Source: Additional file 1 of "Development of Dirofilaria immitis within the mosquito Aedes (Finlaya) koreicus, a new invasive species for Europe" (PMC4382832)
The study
The authors test, in the laboratory, the vector competence of the mosquito Aedes koreicus for the dog heartworm Dirofilaria immitis, a filarial nematode. Mosquitoes from an Italian colony kept at about 25 °C were fed, through an artificial feeder, dog blood with about 3000 microfilariae per ml. Killed and naturally dead mosquitoes were divided into head, thorax and abdomen, dissected in buffered saline and examined under a microscope.

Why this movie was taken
It is one of a set documenting the parasite stages. The caption says it shows first-stage larvae (L1) in the mosquito abdomen. No fluorescent marker or stain is mentioned; the images look like transmitted light. The first frame has an amber background and the last a grey one with the larva larger, so the file probably joins several clips, perhaps of different larvae. Day after infection, magnification, scale and frame interval are not given for this movie; no clock or scale bar is visible in these two frames.

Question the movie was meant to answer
What do larvae of this stage from the mosquito abdomen look like, and what, if anything, do they do?

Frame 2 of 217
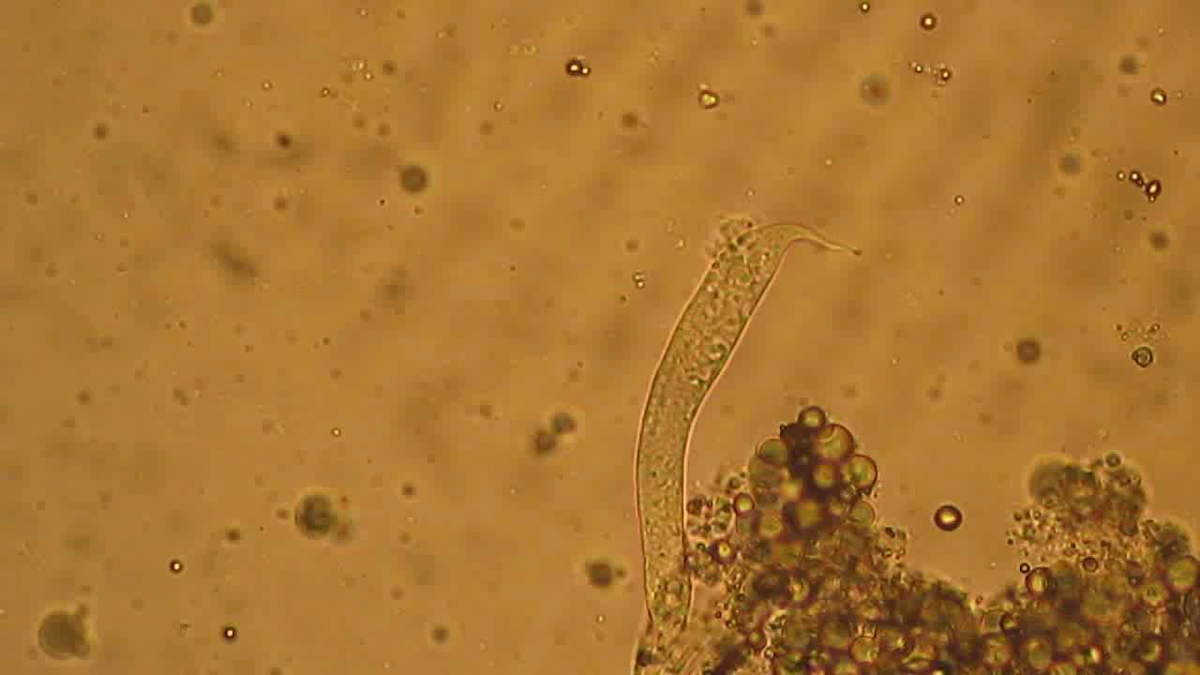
A developing heartworm larva has been released from the abdomen of its mosquito host. It has the short, stout "sausage" build of a first-stage larva, ending in an abrupt, thin, curved tail, where a blood-borne microfilaria would be slender. In competent mosquitoes, swallowed microfilariae move from the midgut to the Malpighian tubules, the insect's excretory organs, enter their cells, then shorten and thicken as organs form. After two moults, infective third-stage larvae travel to the head and mouthparts. A sausage-stage larva therefore suggests that this Aedes koreicus let the parasite get past the blood meal and begin growing; whether it can finish is a separate question.

The cuticle is smooth and continuous, and the granular interior probably consists of dividing cells and organ primordia, including a forming gut, though no organ can be identified with confidence here. The opposite end lies against torn host tissue. The clustered refractile spheres there look like lipid droplets from the abdominal fat body, perhaps mixed with tubule fragments, and loose droplets float in the saline. A small granular clump sits beside the tail base; it could be adhering host debris or material leaking from the larva. The intact outline fits a living larva, but one frame cannot show movement or viability.

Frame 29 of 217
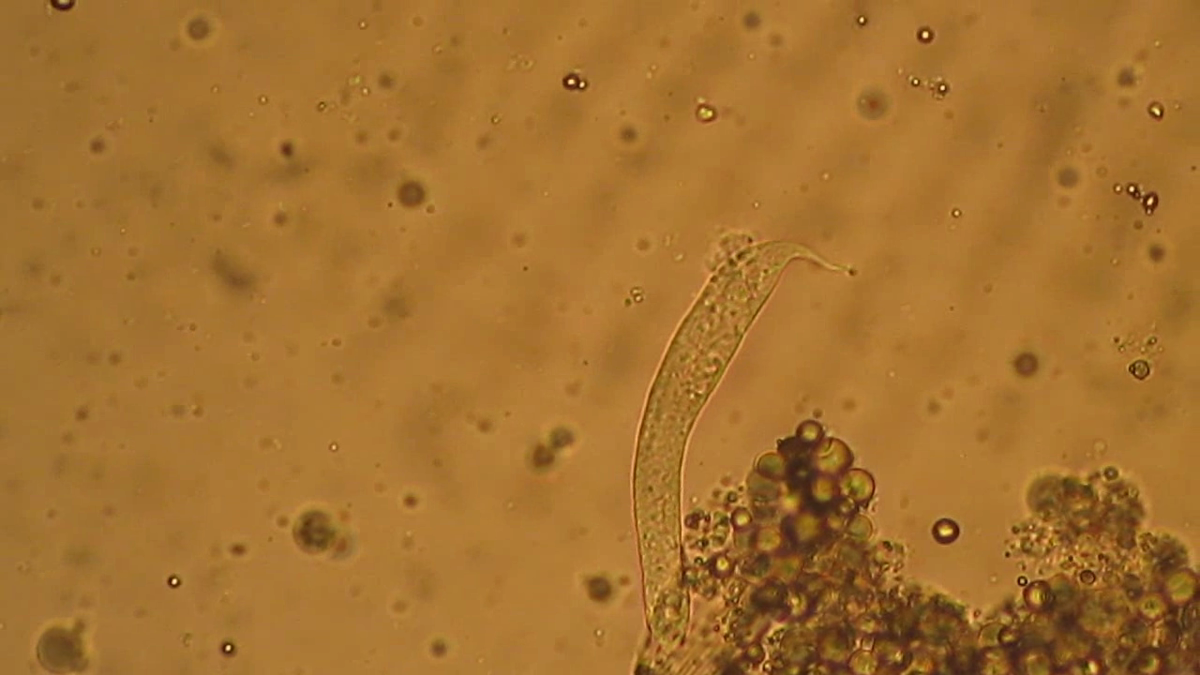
The larva does little over this interval: it keeps the same gentle body curve and hooked tail, does not swim, and its other end stays against the torn tissue. Larva and host tissue shift mostly together, so that displacement is drift of the preparation. Relative to nearby lipid droplets, the tail end wavers by roughly a tenth of a body width and back. That could be faint flexing by body-wall muscle, but passive rocking in the saline would look the same, so viability remains open.

Stillness alone does not mean death. In other filariae, and in *D. immitis* in permissive mosquitoes, the sausage stage is sluggish: it grows inside host cells and remodels its tissues, with little need to travel until later stages. Cooling or dissection damage could also quieten it. The outline stays intact, and the granular clump by the tail base stays attached without obviously growing, which argues against rapid leakage and fits adhering debris better.

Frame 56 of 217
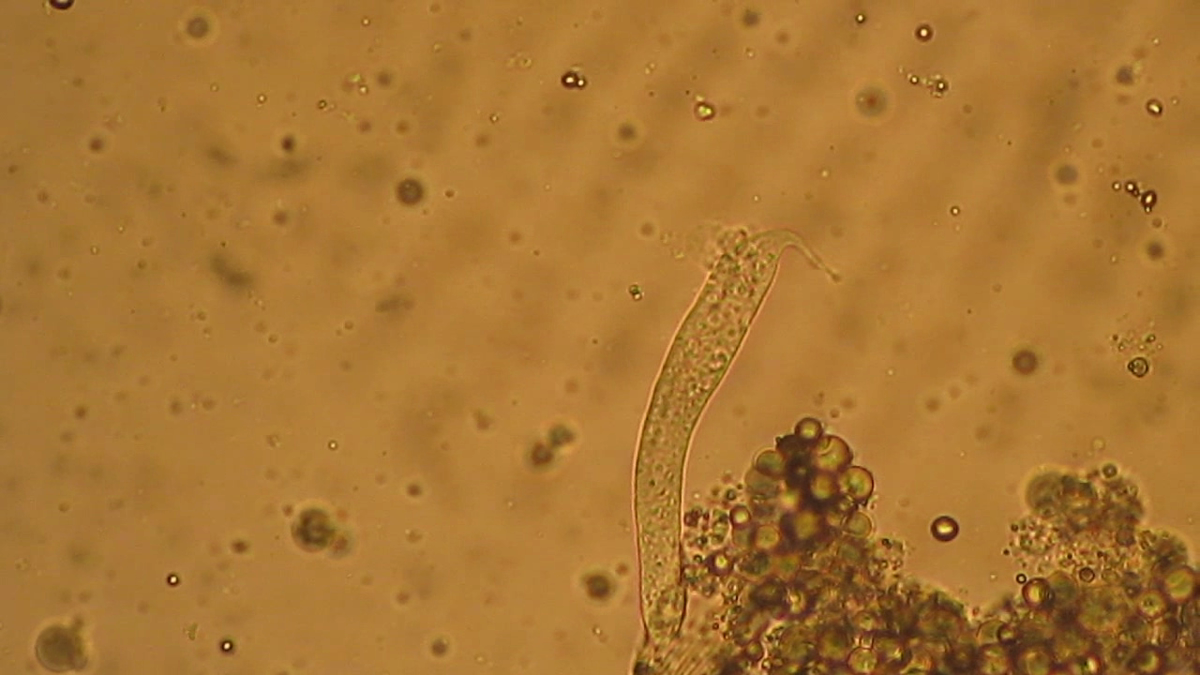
The larva now flexes its tail. The hooked tail lifts slightly, then swings down toward the concave side of the body by nearly half a body width, mostly near the end of the interval, while nearby fat droplets keep their arrangement. Because the hook changes shape relative to them, bulk drift cannot explain it. Contraction of longitudinal body-wall muscle, bending the narrow tail, is the likeliest cause, and favours a living larva. Local flow or internal pressure acting on a flexible tail is a weaker alternative. The thick body bends only slightly and does not travel, in keeping with a sluggish sausage stage.

My earlier view that the clump was simply adhering debris is now less secure: it looks looser, with a faint granular fringe spreading outward. The larva could be losing contents through the anal region, or through a cuticle tear made during dissection, perhaps as contraction raises internal pressure. A focus shift over loosened host debris could look similar, and no opening is resolved.

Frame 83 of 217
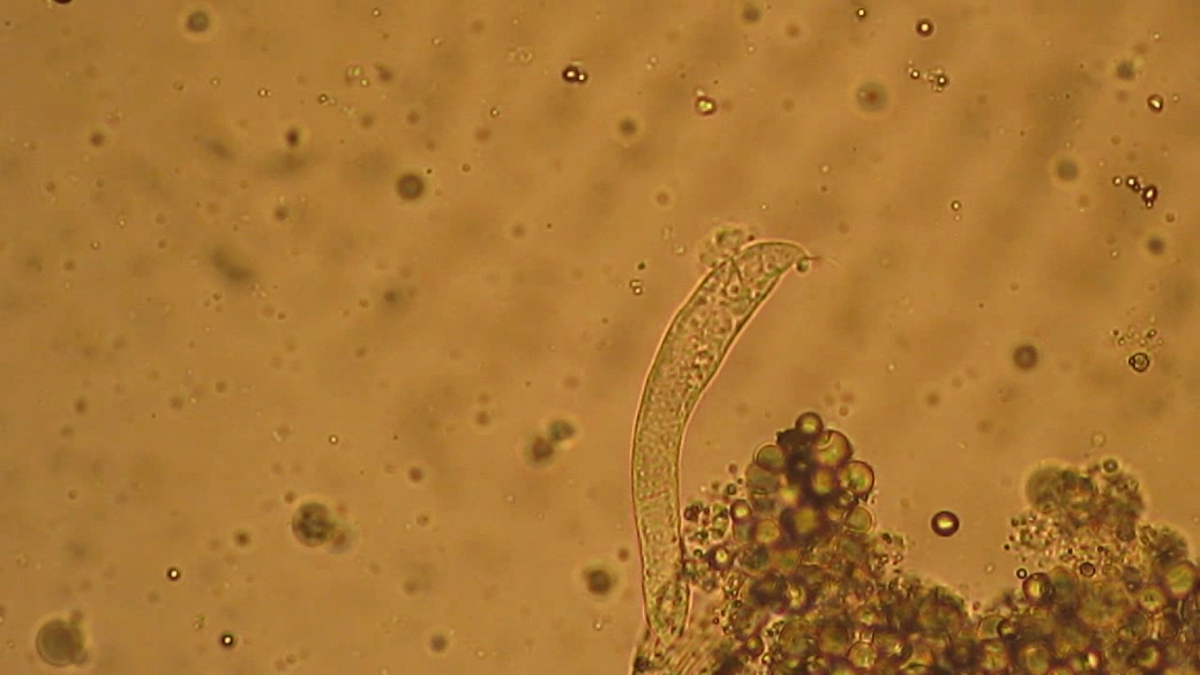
The larva's movement now spreads from the tail into the hind body. The hooked tail folds first, within a few frames, and its thin whip stands upright before swinging down to lie outward. Only then does the thick hind end bend toward the concave side and narrow to a beak-like profile, which it largely holds. The mid-body shifts by only about a tenth of its width, and the neighbouring fat droplets keep their arrangement. A bend that is local, ordered and held fits longitudinal muscle shortening on one side against the pressurised body cavity, and strengthens the case for a living larva. The tail has not obviously shortened: the knob is probably where the whip turns out of the focal plane.

The larva also appears to roll as it bends. Different internal structures come into view and the clump moves out into profile, while the fat droplets stay equally sharp, so refocusing is unlikely. Two dark lines inside the hind body now converge on the base of the clump, probably the walls of the rectum or of rectal cells. This favours an anal origin for the vesicles over adhering host debris, although tissue pushed out through a small tear remains possible. The faint fringe I noted earlier has gone, so steady leakage looks less likely.

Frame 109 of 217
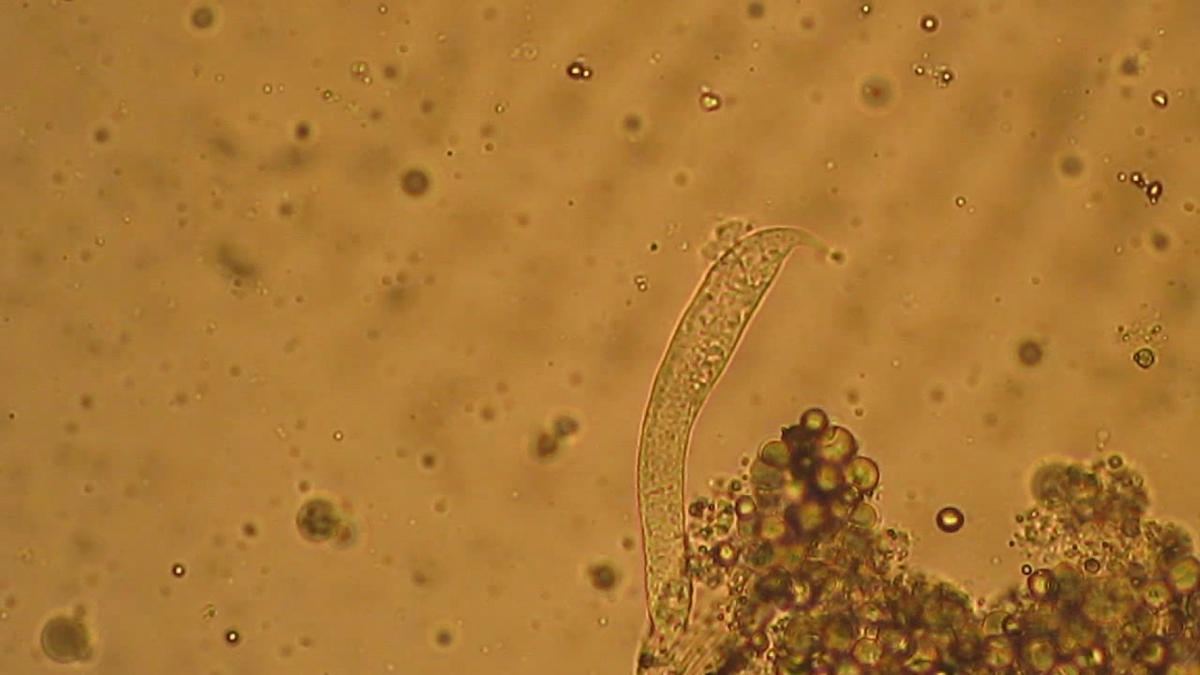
The larva relaxes out of its bend. Its hind end straightens away from the concave side, and the beak-like profile opens into a smooth taper that runs into a curved tail. The uncurling is gradual and comes mostly in the second half of the interval. Against the fat droplets, the tail's knob moves outward by roughly half a body width, while the mid-body hardly shifts. Before that, the fine thread beyond the knob changes direction, at one point standing almost upright, so the thinnest part of the tail moves more freely than the trunk.

Bending, holding and then recovering suggests that longitudinal muscle on the concave side let go. Nematodes lack circular body-wall muscle, so internal pressure, the elastic cuticle and opposing longitudinal muscle probably restore the shape. A passive swing in local flow is now less likely, though rolling may contribute. The tail's reappearance supports my view that it had turned out of focus rather than shortened. The vesicle clump stays compact through the straightening, with no sign of further extrusion.

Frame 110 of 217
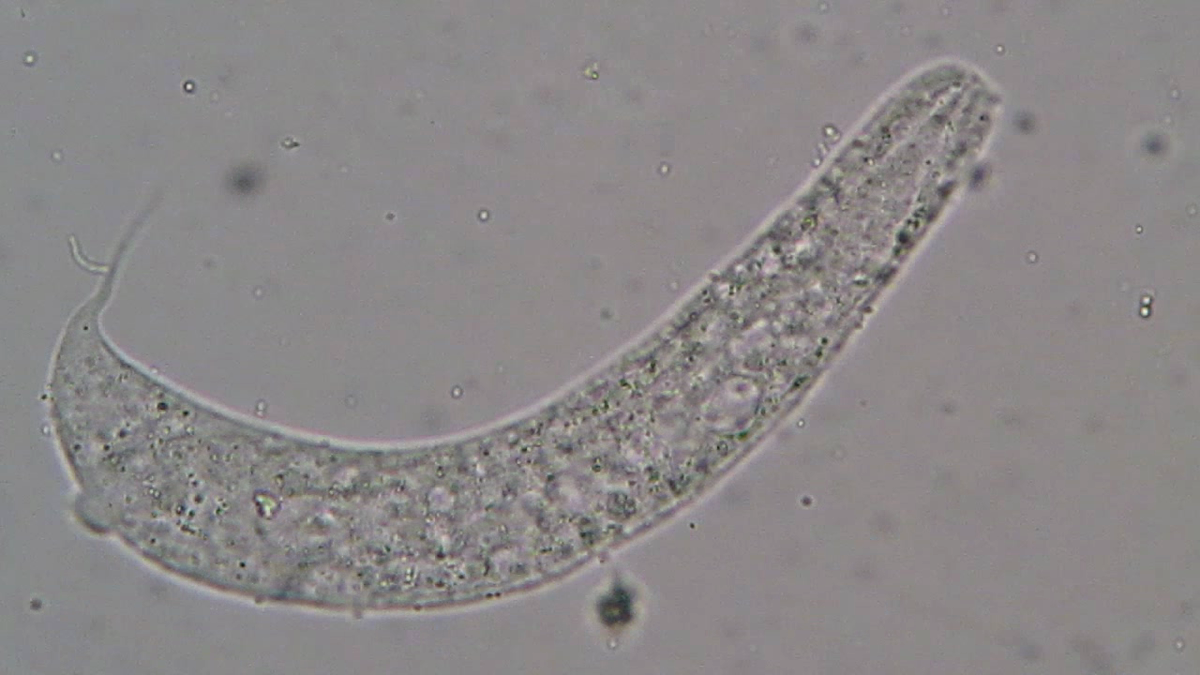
The change here is a cut between recordings, not growth or movement: a sausage-stage larva, perhaps a different individual, now lies free of host tissue. Its body is only about seven times as long as wide, stouter than the first larva appeared, which fits the shortening and thickening of L1 development. Coverslip flattening could exaggerate this, and its larger size may only reflect magnification.

The blunt end is probably the head, where two lines diverge backward from the tip around a finely granular core, likely the outline of the developing pharynx. In *D. immitis* the mouth opens to the exterior only at the first moult (PMC7724712), so this larva is not expected to feed. Behind it, the trunk is packed with granules and clear vesicles, probably growing tissue and stored reserves. About a third of the way back lies an oval body with a smaller rounded centre. The other end narrows abruptly to a whip-like tail.

A small rounded bulge sits on the convex side ahead of the tail, probably the anal plug, which the larva keeps until its second moult (PMC7724712). That would make the convex side ventral. The first larva's clump sat in a similar place, so an anal origin for it gains further support. The side thread on the tail could be debris or loose cuticle. Movement cannot be judged yet.

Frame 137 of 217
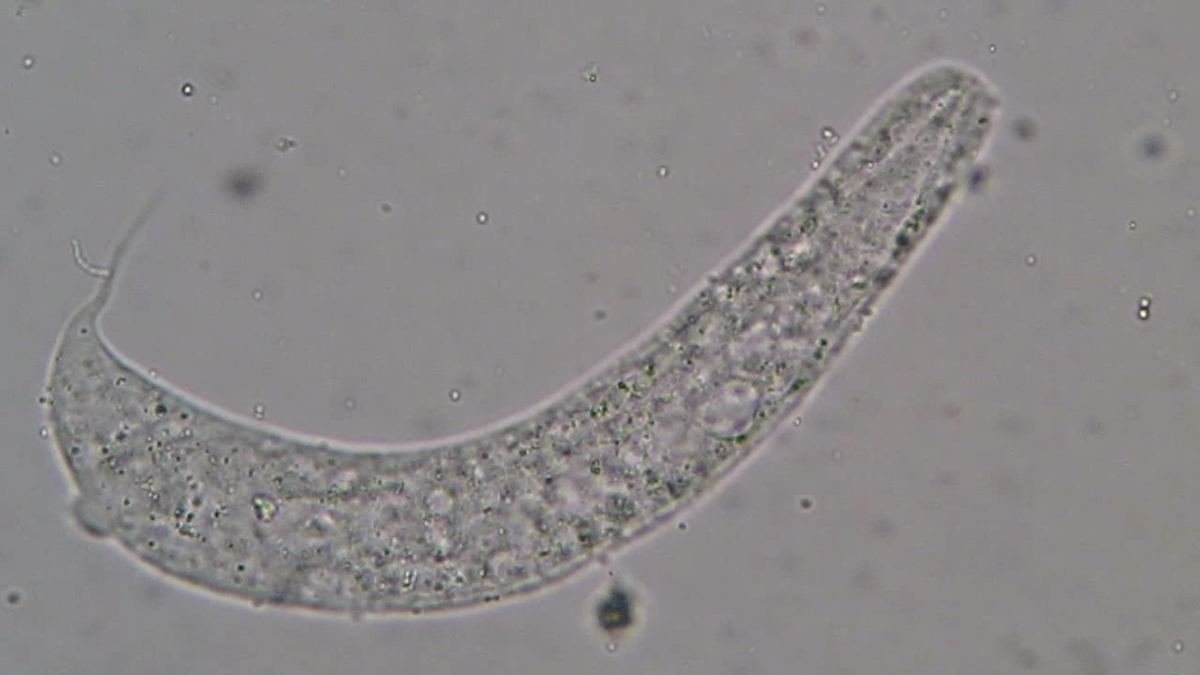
This second larva shows no bending, in contrast to the tail and hind-body flexing of the first. Its trunk curve, whip-like tail and pharynx outline hold their positions to within about a hundredth of a body width, and only the loose side thread on the tail shifts slightly. Some small particles in the saline wander, so the fluid is not locked in place but the larva is still. It may be alive and quiescent, pressed by a coverslip, or dying. Sausage-stage larvae are normally sluggish, so a short still spell cannot decide between these.

The body wall remains smooth, and the bulge near the presumed anus neither grows nor sheds material, which argues against active leakage and still fits an anal plug. The oval body a third of the way back keeps its size, position and sharpness, so it is a real structure. It lies well toward the convex side, the same side as the presumed anus and therefore probably ventral. Filariae have a single large excretory cell (PMC10319439), and in nematodes this system opens ventrally, so an excretory cell with its nucleus is the best guess; a gut cell or a vacuole is also possible.

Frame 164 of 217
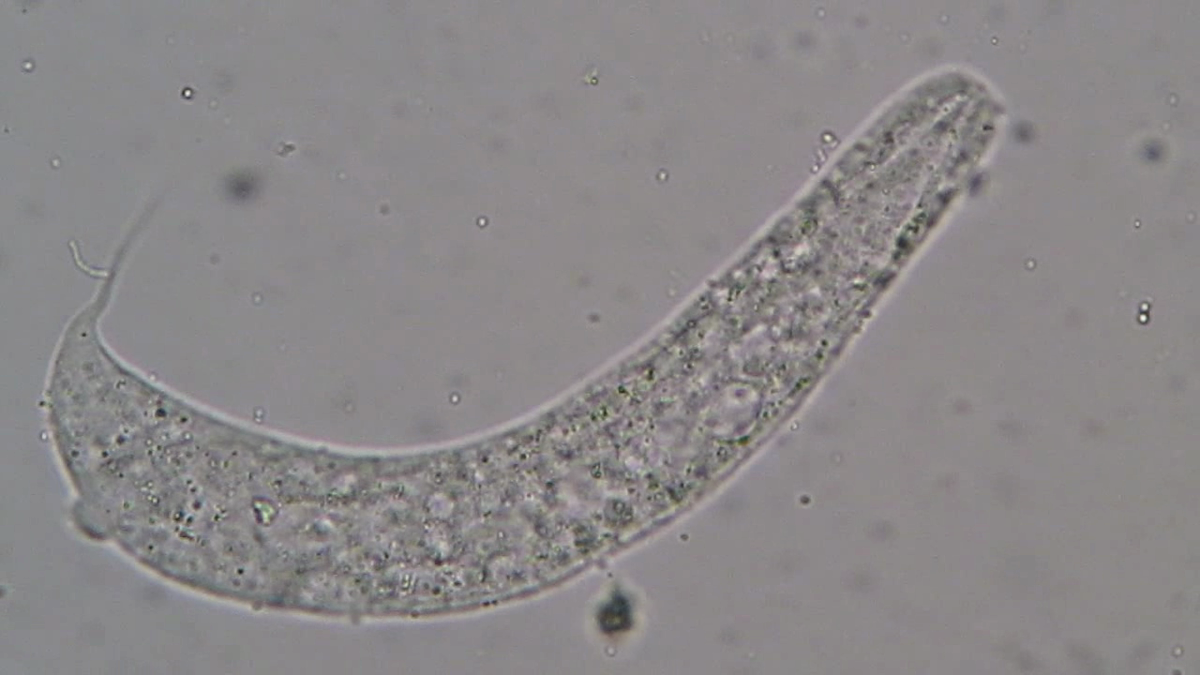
The second larva begins to move its head end. From about halfway through the interval the region behind the head slides slightly forward. Close to the end the head twitches in a single frame toward the convex side, and it stays there. By frame 164 the head has moved about four hundredths of the trunk width. The movement is small but local: the hind half, anal bulge and tail base stay still, and so do settled particles beside the head. Drift or a general flow would have carried these too, and free particles do not jump at the twitch, so it is not a gap in the recording.

An abrupt, directed and retained head movement fits a weak contraction of longitudinal body-wall muscle on the presumed ventral side, and makes a living larva more likely than before. A head that had been stuck to the glass and sprang free under elastic tension could look the same. The presumed pharynx does not pump, as expected while the mouth is closed. Granules in the mid and hind trunk keep their arrangement, so no wave of contraction passes along the body. The oval body is unchanged.

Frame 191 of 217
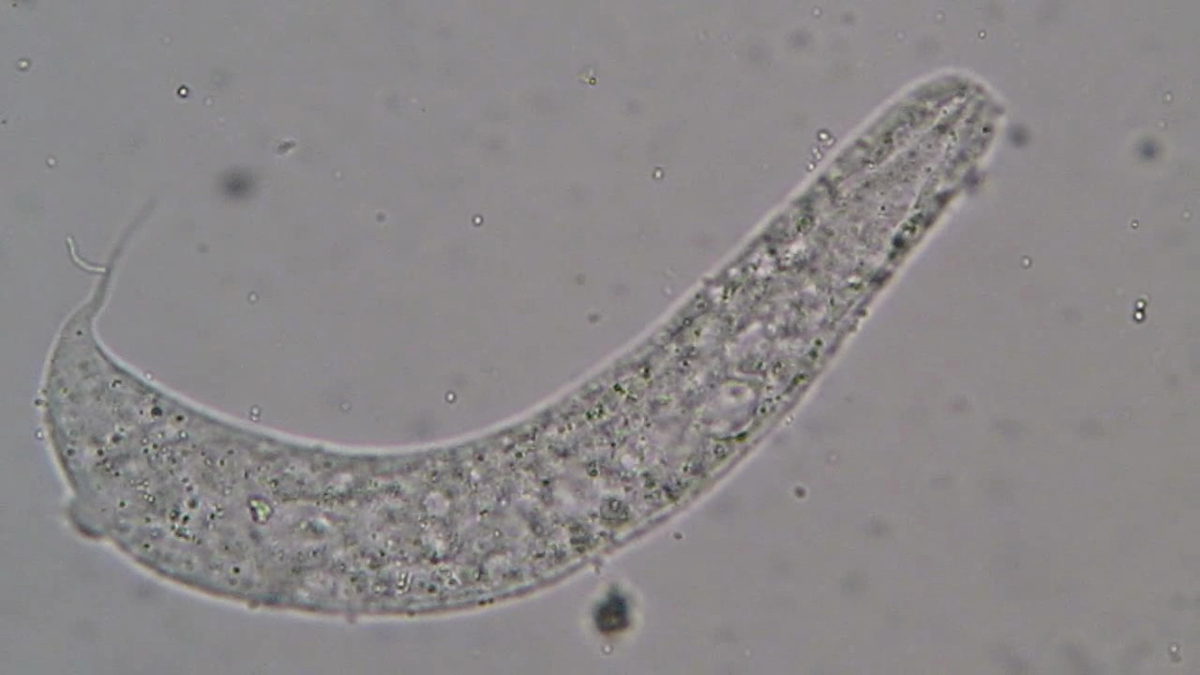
The second larva goes on moving its head. The tip swings a further three hundredths of the trunk width toward the convex side, mostly gradually, so the front of the body straightens slightly out of its curve. The region just behind the head has crept forward along the body axis, and the displacement fades to almost nothing by mid-body. The hind half and tail base stay still, and nearby settled particles hold their places, so drift of the preparation, which carries everything together, does not explain it.

This slow continuation after a sudden twitch fits sustained, weak muscle shortening in the front of a live, sluggish larva. Slow elastic recoil of a front end freed from the glass, or swelling in the saline, are weaker alternatives that cannot be excluded. The loose side thread on the tail shifts a little too, but the tail base does not, so that gives no evidence of tail muscle working.

The granules and vesicles of the mid and hind trunk keep their neighbours, and the oval body stays at the same place in the front third. The contents therefore look held within packed tissue, with no collapse or flow of a broken-down interior.

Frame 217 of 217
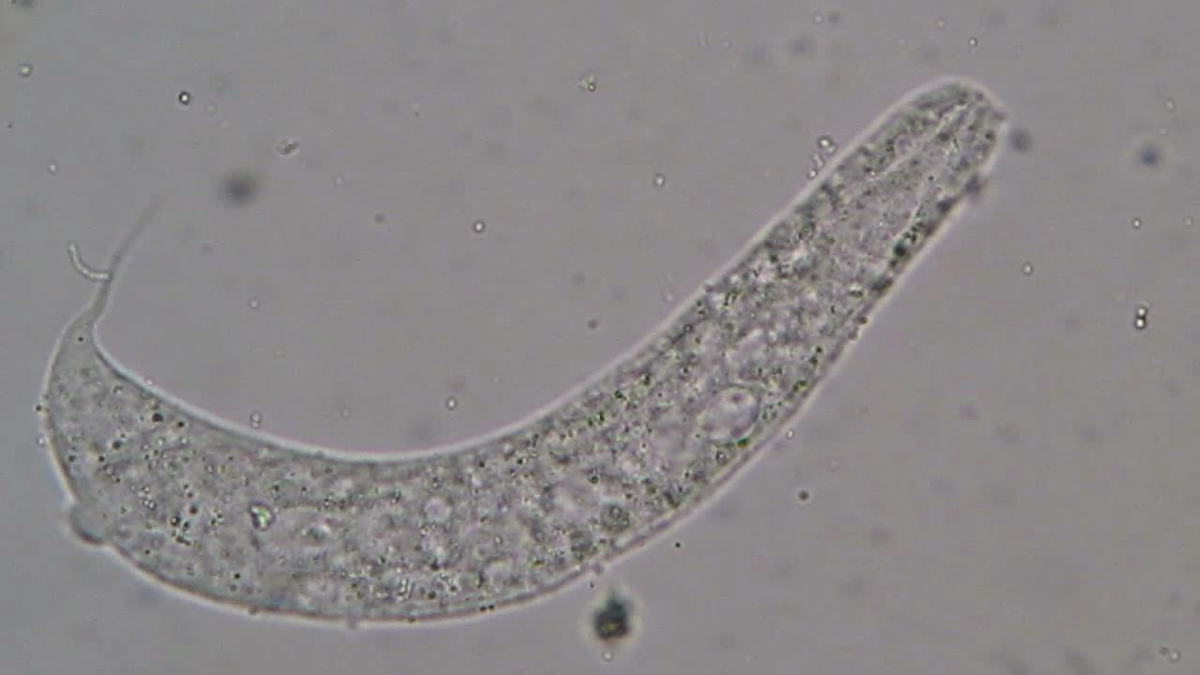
The second larva's head movement slows almost to a stop: the tip shifts only about a hundredth of the trunk width further and holds its new position toward the convex side. Since the recording of this larva began, the head has swung about seven or eight hundredths of the trunk width, roughly an eighth of the head's own width, while the hind half and tail base have stayed put. The larva does not pump its presumed pharynx or sweep its tail. The anal bulge neither enlarges nor sheds material, and the trunk's granules keep their neighbours, so body wall and tissues still hold together. The oval body is unchanged; its side of the body still favours an excretory cell, without identifying it.

Across the movie, the first larva gives good evidence of life by flexing and relaxing its tail and hind body. The second gives weaker evidence: one small head twitch and a slow head bend, which elastic release from the glass could also produce. Together they show that microfilariae reached the sausage stage in this *Aedes koreicus*. Whether they go on to infective third-stage larvae, which competence requires, cannot be judged here.

